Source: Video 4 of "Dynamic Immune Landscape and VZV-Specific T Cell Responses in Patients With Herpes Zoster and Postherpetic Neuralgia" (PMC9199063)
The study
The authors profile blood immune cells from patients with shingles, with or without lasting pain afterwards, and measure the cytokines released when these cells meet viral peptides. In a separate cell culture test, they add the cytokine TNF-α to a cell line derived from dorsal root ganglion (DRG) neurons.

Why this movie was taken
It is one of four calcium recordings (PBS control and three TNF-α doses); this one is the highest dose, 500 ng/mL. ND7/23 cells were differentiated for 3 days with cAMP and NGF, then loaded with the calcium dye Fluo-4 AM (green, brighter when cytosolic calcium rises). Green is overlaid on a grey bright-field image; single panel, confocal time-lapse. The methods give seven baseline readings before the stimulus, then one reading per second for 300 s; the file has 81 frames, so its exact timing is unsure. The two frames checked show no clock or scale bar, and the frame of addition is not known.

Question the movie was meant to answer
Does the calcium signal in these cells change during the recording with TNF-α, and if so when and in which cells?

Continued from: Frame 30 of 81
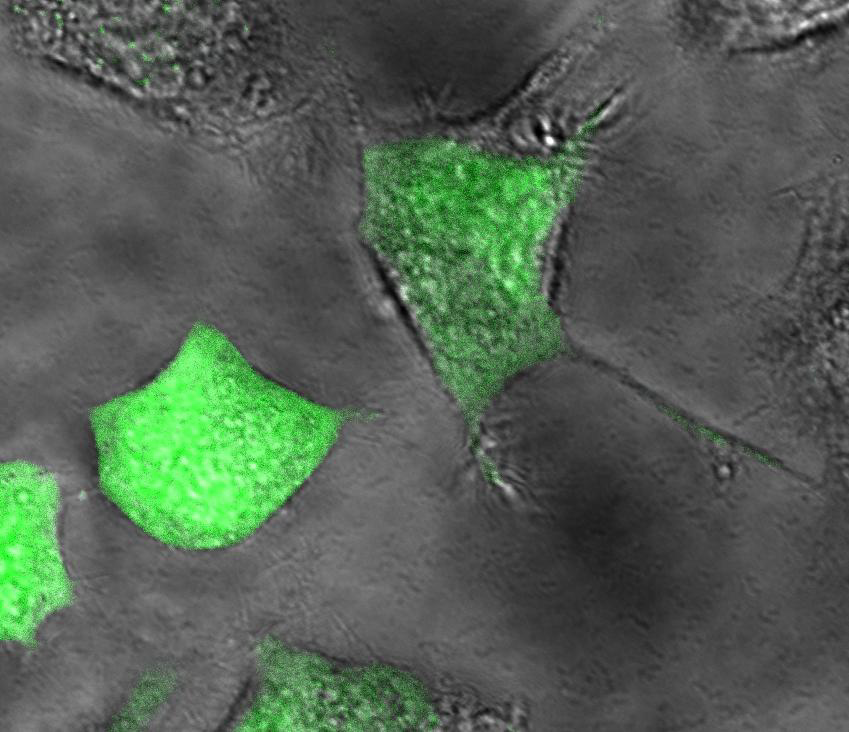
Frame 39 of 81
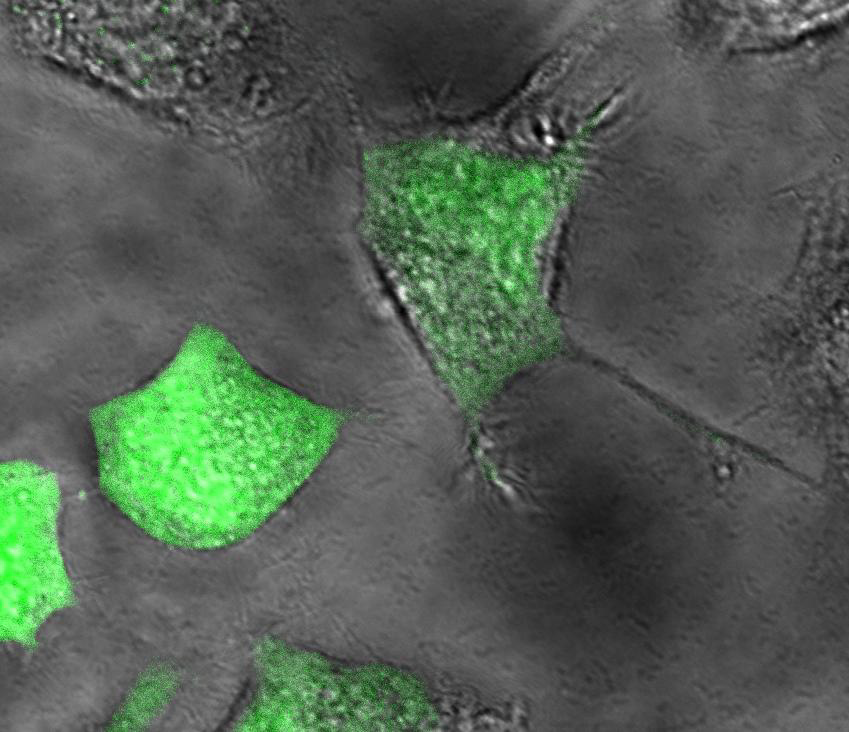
Calcium in the neurite-bearing cell has passed its peak and is probably being cleared slowly. Its Fluo-4 signal levels off around frames 32–33, then declines by more than a quarter across the body while staying strongest in the upper part and well above its dark state before the jolt. The neurite loses most of its signal, as thin processes may do quickly because they have much pump-bearing membrane for their volume. The rounded cell also peaks near frame 32 and dims modestly, mostly on its neurite-cell side and along its thin side process. The lower cell peaks at about the same time, and the upper-left cell's faint diffuse signal comes and goes around that moment too. The edge neighbour tops out later, near frame 36, and stays bright, partly at the display limit.

The lower-edge process does the reverse: after its early loss it has roughly doubled in signal since frame 30. Bleaching cannot explain that gain; an independent calcium rise, or slow focus drift, could, although bright-field granules change little. In the cell bodies, a single rise with slow recovery and no repeated spikes fits a transient after the mechanical jolt but does not exclude a TNF-α contribution.

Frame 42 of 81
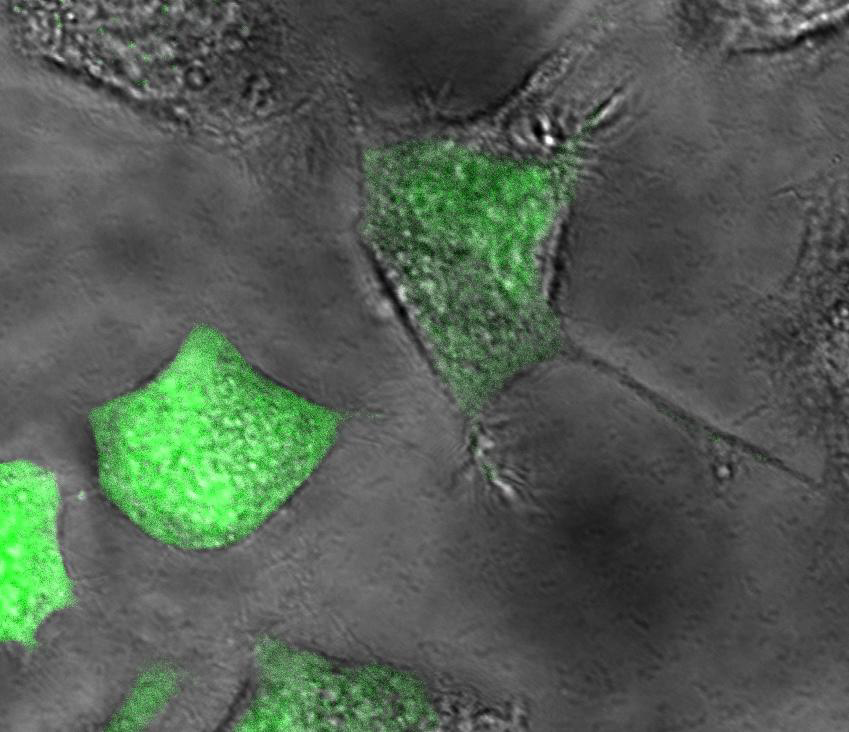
Calcium probably continues to be cleared from the neurite-bearing cell, steadily and without a new rise. Fluo-4 signal falls a little with each frame, most visibly in the tapered lower body and along the flank away from the neurite, while the upper part on the neurite side stays brightest. The same pattern at lower intensity fits a connected cytosol draining as a whole, with pumps and mitochondria now outpacing residual influx or ER release.

The rounded cell and the lower cell also dim, but the lower-edge process keeps its signal and gains slightly. Bright-field granules barely change, so focus drift explains this step less well than earlier ones. Bleaching may add to the losses, but because it would dim all loaded compartments together it fits poorly with the process that does not fade. The edge neighbour loses very little, though display saturation could hide part of its decline.

Signal still remains well above its pre-jolt level in the neurite-bearing cell, so recovery is slow and incomplete. That does not separate TNF-α from the mechanical stimulus.

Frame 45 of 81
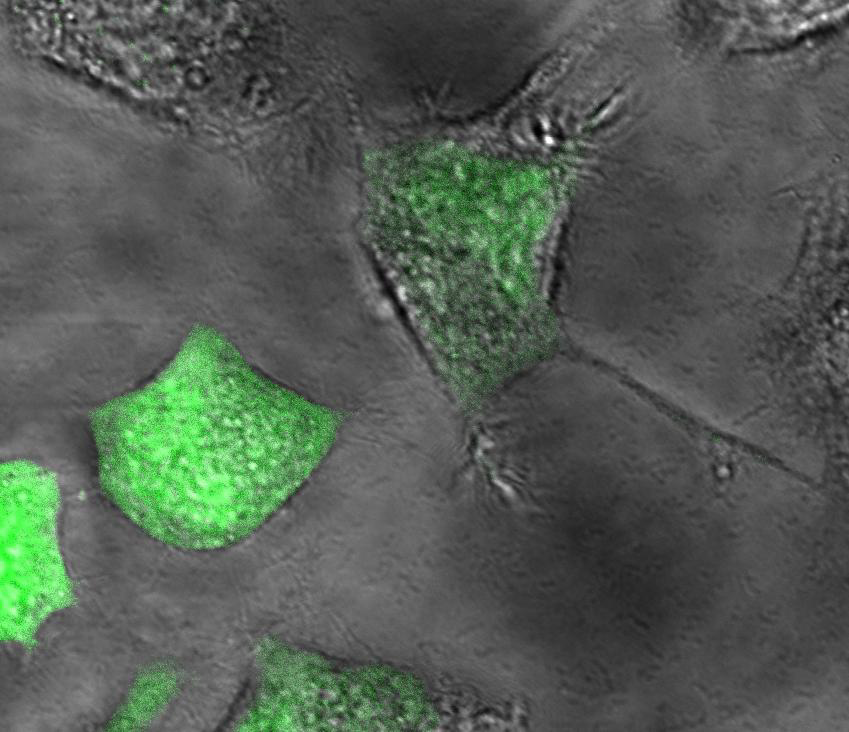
The cells probably keep lowering cytosolic calcium, at about the same slow pace and with no second rise in their bodies. The neurite-bearing cell's Fluo-4 signal falls further through its tapered lower body, and the last traces in its lower tail and short upper process nearly vanish. The rounded cell now shows the decline more clearly: it dims gradually, mostly on the flank facing the neurite-bearing cell, and its thin side process fades out.

Thin processes could clear calcium sooner because pump-bearing membrane encloses little cytosol, but they were already faint, so the same fractional loss would make them disappear first. The lower-edge process still gains a little signal while these cells fade, which weakens uniform bleaching as the whole explanation, although slight focus drift could still favour some compartments. The edge neighbour also loses a little, most visibly along its inner margin, while its core remains near the display limit and may hide more.

The cell bodies thus show no repeated spiking or renewed influx, and this slow recovery still cannot distinguish TNF-α from the mechanical stimulus.

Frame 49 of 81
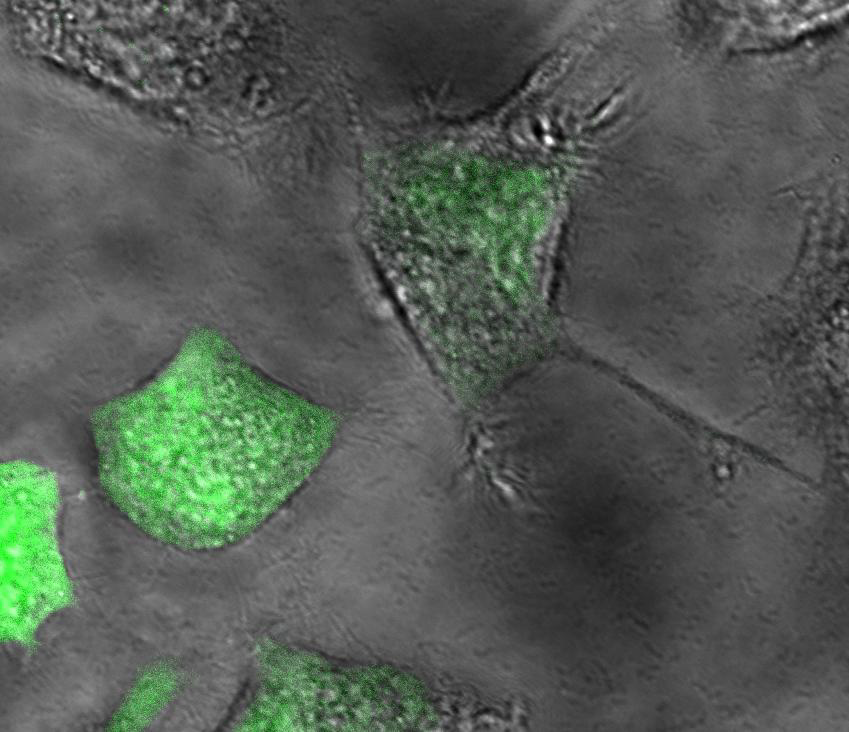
The cells are still lowering cytosolic calcium, probably along the same slow decline, with no second rise. The rounded cell shows it best: its Fluo-4 signal falls a little in each frame, most visibly in the upper corner and the flank facing the neurite-bearing cell, while the lower body stays bright. The neurite-bearing cell's tapered lower half is nearly back to its dark pre-jolt level, but its upper part still holds signal. The lower cell also dims slightly, and the edge neighbour's margins begin to lose intensity, so it may be coming off the display limit.

In other work on DRG neurons, mitochondria take up calcium during a large load and release it slowly, prolonging recovery. Such buffering, or a small persistent influx, could explain this long tail. The lower-edge process again shows no clear loss while bright-field granules stay steady, so uniform bleaching alone still fits poorly. Nothing here separates TNF-α from shear.

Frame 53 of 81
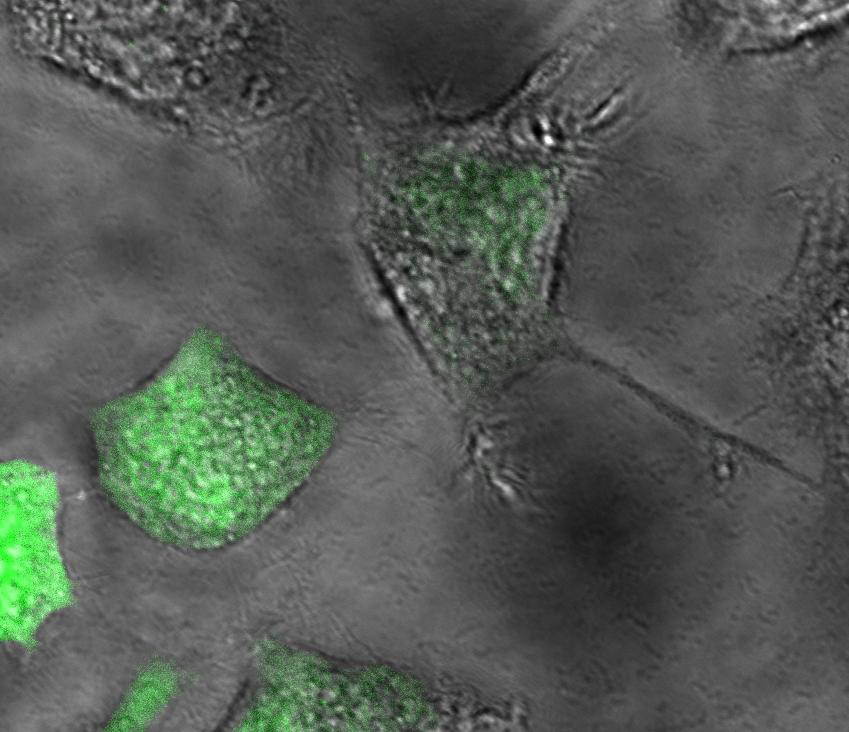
The responding cells keep lowering cytosolic calcium in small, even steps, with no new rise in any of their bodies. The neurite-bearing cell's upper body, the last part to hold Fluo-4 signal, has faded steadily along with the rest and now keeps only a fraction of its peak, while its tapered lower half is almost back to the pre-jolt dark state. The rounded cell dims most visibly along the flank facing the neurite-bearing cell. That flank was already weaker, so it may be thinner rather than clearing calcium faster. The lower cell fades too, and the edge neighbour loses a little, mainly at its margins.

A smooth decline suggests that pumps are gradually winning over residual influx or mitochondrial release. Granules and outlines barely change, so focus drift explains little here, and the lower-edge process still gains signal slightly, which bleaching alone would not predict. The cells therefore look to be recovering from one event near the jolt; if TNF-α is still present, it is not visibly sustaining high calcium in them.

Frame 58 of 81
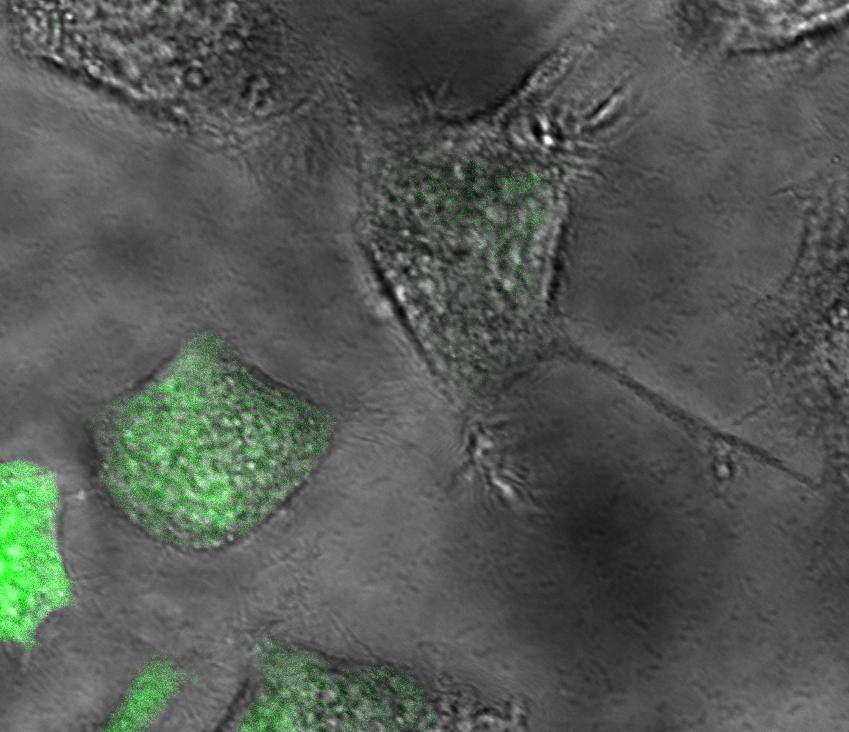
The responding cells keep lowering cytosolic calcium at the same slow pace, with no spike or second rise in their bodies. The rounded cell's Fluo-4 signal falls in small steps across the whole body. It now survives best in the lower body and the side toward the edge neighbour, giving a patchy look again as the weaker flank and corners fade. In the neurite-bearing cell, the tapered half and the margin away from the neurite are essentially dark, leaving only a dim remnant in the upper body. This retreat probably reflects a general decline reaching the detection limit first where cytoplasm is thin or dye sparse, rather than local clearance.

The lower cell also fades slightly, but the lower-edge process gains a little more and then levels off, so calcium handling may differ between compartments, although slight focus drift could mask a loss there. The edge neighbour has lost only about a seventh of its peak signal, most clearly along its inner margin; part of its core still sits at the display limit, so its true loss may be larger. Pumps slowly outpacing residual entry or mitochondrial release would explain this, with bleaching possibly contributing. The cause of the original rise remains unresolved.

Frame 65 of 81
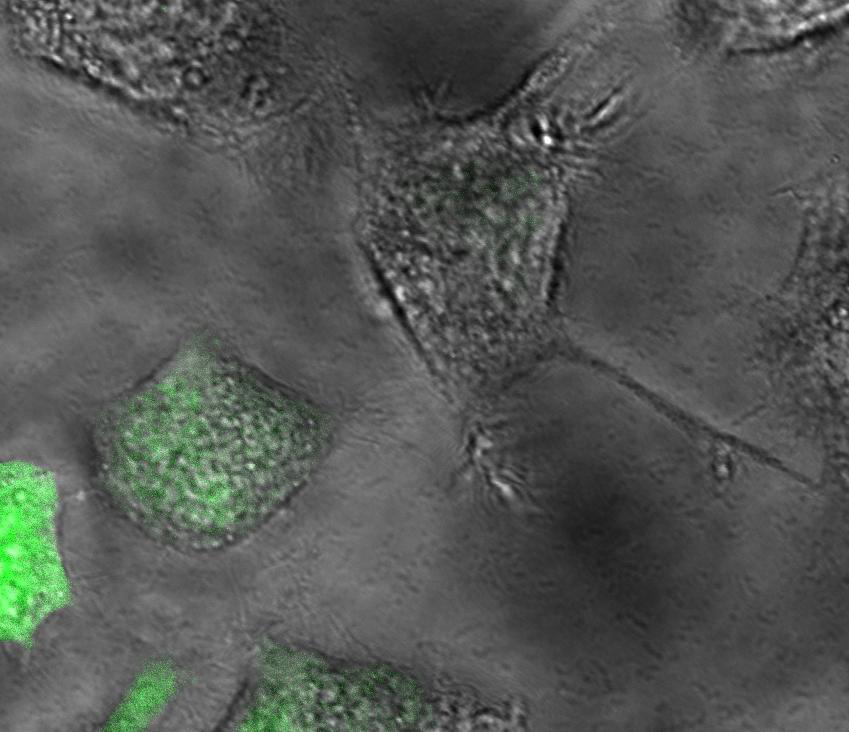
The neurite-bearing cell has nearly completed its calcium recovery: Fluo-4 signal shrinks to a trace in the upper body on the neurite side, close to the dark state before the jolt. The rounded cell keeps declining smoothly, its flank facing the neurite-bearing cell now almost dark while patches persist in the lower body and toward the edge neighbour. The lower cell also fades, and the edge neighbour loses signal along its inner margin, though its core stays bright.

The lower-edge process, which had been gaining while the cell bodies faded, now dims slightly too. Its earlier gain still argues against bleaching as the whole explanation, but this shared, gradual loss could be partly dye loss rather than pumping. Fluo-4 itself binds calcium, so heavily loaded cells may also recover more slowly, which could help explain why the brightest cell stays bright longest.

No cell shows a second rise or spiking in this interval, so any TNF-α still present is not visibly maintaining high calcium.

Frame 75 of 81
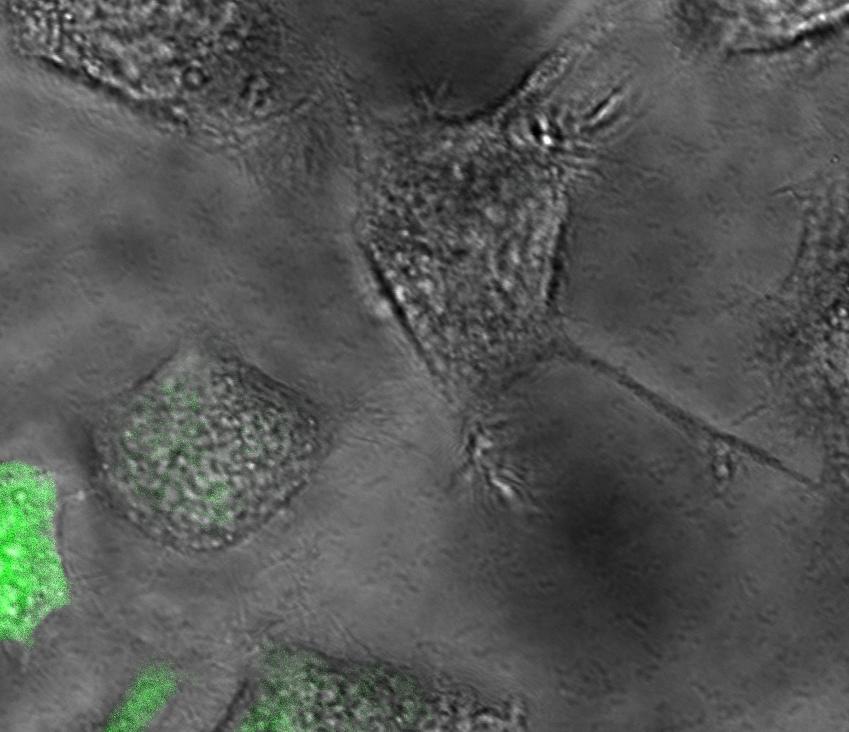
The neurite-bearing cell has returned to its dark, pre-jolt appearance: the last Fluo-4 trace in its upper body fades out by about frame 72. Its calcium has therefore probably come back near rest, though a display cut-off could hide a small remaining elevation. Its outline and neurite stay intact, so it shows no sign of injury from the calcium load.

The rounded cell keeps draining smoothly, losing its upper corner and the flank facing the neurite-bearing cell and leaving weak patches toward the edge neighbour and in the lower body. The lower cell, the lower-edge process and the edge neighbour's inner margin dim more modestly. Granules hardly change, so focus drift explains little. Pumping remains plausible, but bleaching or dye export, which anion transporters carry out in many cells, could contribute to so shared a decline.

No cell shows renewed calcium entry, so the record still looks like one transient following the jolt, with TNF-α and shear unseparated.

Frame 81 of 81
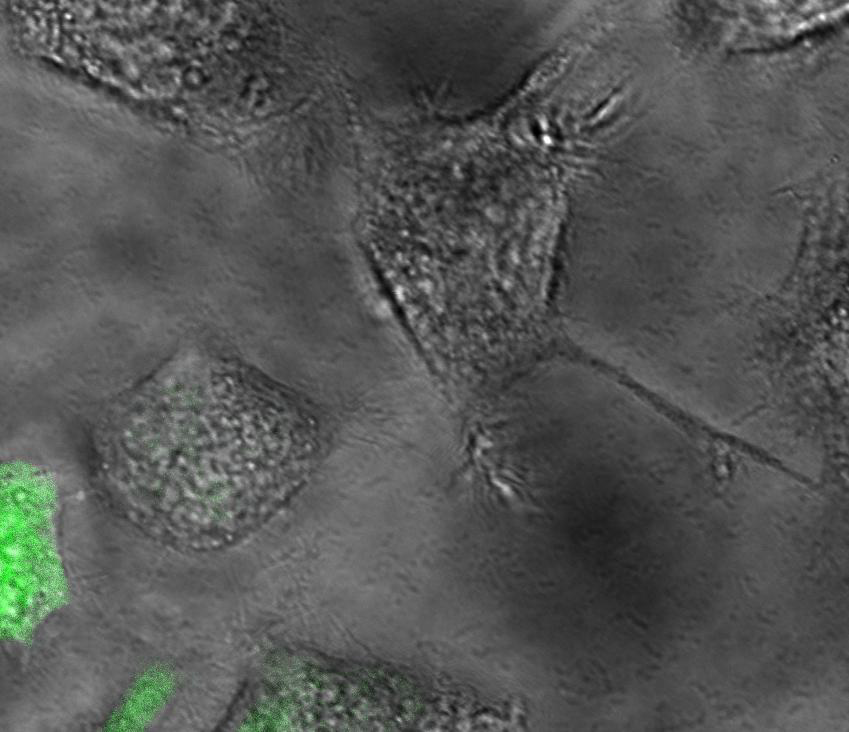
The rounded cell has almost completed its decline: Fluo-4 signal thins to faint traces toward the edge neighbour and in the lower body, below its level just before the jolt, without a spike or rebound. Cytosolic calcium is probably near rest there, but bleaching or dye loss could carry the signal down too, and a small drift of plane prevents a strict comparison with its patchy pre-jolt state. The lower cell also fades slightly, while the lower-edge process is now steady. The edge neighbour keeps more than half its peak signal, so it may hold more dye or clear calcium more slowly. The neurite-bearing cell remains dark and intact.

Over the recording, the cell bodies most likely made one large, uneven calcium transient after the frame 25 jolt. It was clearest in the neurite-bearing cell, which rose from frames 26–27, peaked near frames 32–33 and faded by about frame 72. TNF-α was probably added earlier, at frames 8 and 9, where the other recordings are also disturbed, so the transient follows a second mechanical event more directly than the addition. Any TNF-α contribution, for example by sensitising the cells, cannot be separated here.

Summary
Neurons keep resting cytosolic calcium low by pumping it out and into the ER; entry or ER release raises it until pumps and mitochondria restore balance. In these ND7/23 cells, the rounded cell and its edge neighbour brighten slightly over frames 1–9 and fall back at frame 10. A disturbance at frames 8–9 is probably the addition, because the PBS and lower-dose recordings are disturbed at frames 7–10 too. No cell rises afterwards through frame 24. At frame 25 a second, stronger jolt blanks the signal. At frame 26 calcium is more than ten times brighter, as displayed, in the rounded cell and its edge neighbour, and a lower-edge process flares. The neurite-bearing and lower cells climb from frames 27–28; these and the rounded cell peak near frames 32–33, the edge neighbour near 36. The neurite-bearing cell is dark by about frame 72 and the rounded cell almost dark by 81, while the edge neighbour keeps more than half its peak. Granules at frame 26 nearly match frame 23, so focus does not explain the rise, though bleaching or dye loss may add to the decline. No cell body spikes again or loses its attachments. Real time per frame is unknown.

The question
The movie answers partly. Fluo-4 signal changes strongly: frame 24 is weak, frame 33 is strong in four cell bodies (rounded, edge, neurite-bearing and lower cells), and frames 49 and 81 show uneven recovery. The upper-left cell gains only faint, brief signal and the right-hand cell shows no clear rise, so the response is selective. But it starts right after the frame 25 jolt, about 16 frames after the probable addition, and the PBS and 250 ng/mL recordings show no such second jolt. A mechanical trigger is therefore at least as likely as TNF-α, possibly acting on cells that TNF-α had sensitised. In other work, minutes of TNF-α enhance ion-channel currents in DRG neurons through p38 (PMC8048296). The controls do not settle it: with PBS, two of three cells brighten slowly to more than twice their level, while at 250 ng/mL one cell climbs gradually after the addition to a much larger peak near frame 45. The addition frame is unmarked, so repeats without a second jolt, analysed as intensity per cell, are needed.

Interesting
The edge neighbour and rounded cell looked similarly bright before the jolt, yet only the edge neighbour stays bright at frame 81. It may clear calcium more slowly or have taken up a larger load, partly hidden by display saturation. The difference is clear, its cause uncertain. Ratiometric Fura-2 imaging with mitochondrial or plasma-membrane pump inhibitors would test this.

The neurite-bearing cell rises after its neighbours and climbs over several frames. Slow ER release, or ATP released by mechanically disturbed cells (PMC5610203), could delay it. I am fairly confident of the delay, but not its mechanism. Calcium-free medium, thapsigargin and apyrase would separate these routes.

The lower-edge process behaves differently from the bodies: it flares at frame 26, loses most of its signal by frame 29, then slowly regains part of it until about frame 57. Fast clearance and a separate later rise could explain this, or a small change of plane through a thin structure. The pattern is clear, the cause a guess; imaging a stack of planes would test it.

Some cells show almost no response. They may lack TNFR1 or mechanosensitive channels, have differentiated differently, or simply hold little dye. The weak dye response is clear; true insensitivity is a guess. A final ionomycin pulse would check loading, followed by staining the same cells for TNFR1, Piezo channels and neuronal markers.

